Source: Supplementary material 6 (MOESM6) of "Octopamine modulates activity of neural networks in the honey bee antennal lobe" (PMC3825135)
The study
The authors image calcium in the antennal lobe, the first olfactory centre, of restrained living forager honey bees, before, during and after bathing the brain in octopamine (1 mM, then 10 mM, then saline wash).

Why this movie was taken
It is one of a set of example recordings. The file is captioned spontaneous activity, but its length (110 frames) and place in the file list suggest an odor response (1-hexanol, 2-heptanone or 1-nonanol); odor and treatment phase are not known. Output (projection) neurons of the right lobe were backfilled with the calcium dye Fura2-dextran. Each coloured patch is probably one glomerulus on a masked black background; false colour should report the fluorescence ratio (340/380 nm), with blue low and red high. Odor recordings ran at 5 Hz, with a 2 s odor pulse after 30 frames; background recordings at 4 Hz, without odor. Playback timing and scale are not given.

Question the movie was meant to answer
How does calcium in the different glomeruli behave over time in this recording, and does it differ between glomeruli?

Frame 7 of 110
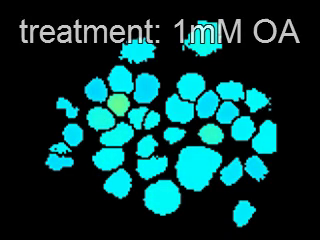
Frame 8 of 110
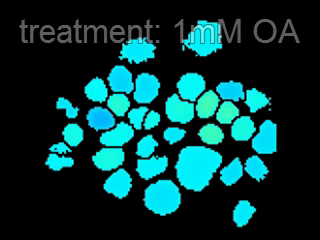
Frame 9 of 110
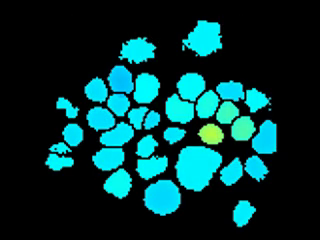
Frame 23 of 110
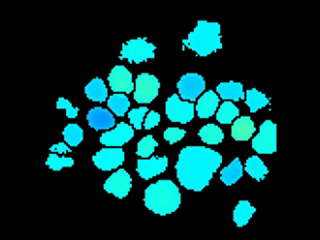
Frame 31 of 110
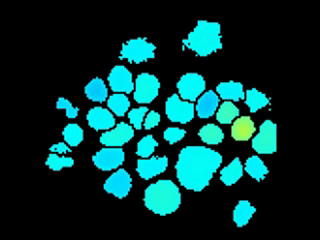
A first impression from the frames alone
One glomerulus loses a spontaneous calcium burst in under a second but keeps its odor response for many seconds. Seen: the glomerulus that becomes the strongest odor responder also makes the largest early spontaneous rise (frames 7-10). By frame 13 it is below its norm, and it stays low at frames 16 and 19. After the odor it stays clearly raised through frame 84, with no comparable undershoot. Inference: its early fall suggests calcium and dye can clear quickly in these projection neurons. The long odor tail then probably needs continued firing, lingering receptor drive or network persistence rather than slow clearance alone. The undershoot after the burst but not after the odor could mean the two events recruit inhibition or after-hyperpolarization differently. The odor rise is larger and longer, so saturated extrusion or calcium release from stores could also slow its decay.

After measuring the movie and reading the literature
Bee smell signal lingers after one odor
In one odor-processing unit of one bee's brain, calcium fell within a second after three spontaneous bursts and after one odor, yet stayed up for seconds after another odor, which suggests, but does not prove, that the long signal is more than slow calcium removal.

Each glomerulus of the bee antennal lobe collects one class of receptor input, which projection neurons carry onward. The first reader saw the best nonanol responder lose a spontaneous calcium burst within a second but keep its odor response for many seconds, and argued that the tail needs more than slow clearance.

What cannot be tested here comes first. There are no spikes, receptor recordings, blockers, raw 340/380 nm data or load-matched pulses, so the cause of the tail stays inference.

The contrast itself is real. In this movie (1 mM octopamine, 1-nonanol) the glomerulus rises at frames 7-10 and falls with a time constant near 0.36 s; after nonanol it decays with one near 10 s. Distant patches do not join the burst, but three near neighbours rise weakly. The tail recurs in 4 of 4 nonanol movies of what appears to be one bee (3.5 s before treatment, 8.8 s in 10 mM octopamine, 5.0 s after wash). Late upward drift may inflate the value here.

The undershoot is not supported. Frames 13-21 are low, but frames 1-4, before the burst, were nearly as low, and at 10 mM the glomerulus dips without a burst. Against this, Suppl. Fig. S1a shows one raised-then-low stretch in what is probably the same glomerulus.

The most useful test was another odor. With 2-heptanone at the same octopamine dose, the glomerulus reached a similar displayed peak and lost it with a time constant of 0.35 s while the odor was still on. Two later bursts in that movie were also brief. So 3 of 3 large bursts and 1 of 1 heptanone response cleared fast, which argues that peak size alone does not slow clearance. I infer persistent input after nonanol. Several points weigh against certainty: the brief events carry less calcium, display scales differ between files, heptanone is followed by a small second rise at frames 49-54, and 3 of 7 nonanol responders in this movie shut off within 0.6 s, so lingering odor cannot drive all glomeruli alike.

The paper states that decays differ between glomeruli. Fig. 1d plots a pre-odor bump and then a slow nonanol tail in A33, and S1a the persistent nonanol rows. I found no comparison of the decays within one glomerulus. Odor-specific prolonged calcium in receptor axons and projection-neuron dendrites is known in flies (PMC5960692), and moth dendritic calcium follows spikes poorly (PMC3929629), so continued firing is not implied. This is a small new case of a known kind, from one glomerulus.

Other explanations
1) Load-dependent calcium handling (filled buffers or stores, saturated extrusion, leaking for seconds), about 28%. For: only nonanol is sustained. Against: pre and wash have similar nonanol plateaus (+1.34, +1.27) but tail tau 3.5 and 5.0 s, against 8.8-10.3 s in octopamine; yet octopamine could itself alter clearance, so this does not exclude it. Untested.
2) Out-of-focus light from slow neighbours (A33- and A17-like), about 8%. For: widefield imaging, large slow patch adjacent. Against: in pre the target halves in 2.0 s, A33-like 4.8 s, A17-like over 13.6 s.
3) Drift or bleaching, under 4%: contaminates frames after about 87 in the main movie and may inflate its tau; cannot give the tail in 4 of 4 movies.
4) Separate question, a true burst-triggered undershoot, about 10%: of 22 listed events over all patches 5 average more than 0.1 below their local pre-level afterwards, 1 is level and 16 are above; in the target 1 of 2 is below.

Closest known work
Nearest: PMC3825135 (opened, source), same data; plots slow tails, brief background events and glomerulus-dependent decay. Left as new: reading burst, heptanone and nonanol decays side by side in one glomerulus.
PMC5960692 (opened, passages; Drosophila, Lüdke et al. 2018): odor- and glomerulus-specific post-odor calcium in receptor axons and projection-neuron dendrites, classed on, off or prolonged. Same: odor-dependent prolonged calcium, already at receptor axons. Differs: fly, 10 s odor, no burst comparison.
PMC3929629 (opened, passages; silkmoth): dendritic projection-neuron calcium tracks spikes poorly and is attributed to nicotinic receptor entry; kernel tau 1.5 s. So a tail need not mean firing. Differs: pheromone, no bursts.
PMC10299490 (opened, passages; honey bee): slow calcium offset limits firing-rate estimates. Differs: no tail against burst test.
Moreaux and Laurent (locust) was a lead from memory; a check did not return it, so not tested.

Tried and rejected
Undershoot as burst-triggered: not supported, the pre-burst level is nearly as low, though S1a hints at one such sequence. Nearest-colour lookup in matplotlib's jet piled values at cyan; replaced by an analytic scale. Repeated frames: none in four nonanol movies; frame 110 is black, left out. MOESM17: raw grey, not usable with this scale. Single-kernel deconvolution (tau 0.3 s) gives input above baseline 4-8 s into the tail in 4 of 4 nonanol movies, but it assumes the linearity in question, so it is not evidence. Pooled peaks (34 events, median half-decay 0.2 s) are biased to fast events by peak picking, so not used. Octopamine prolonging the tail: suggestive only.

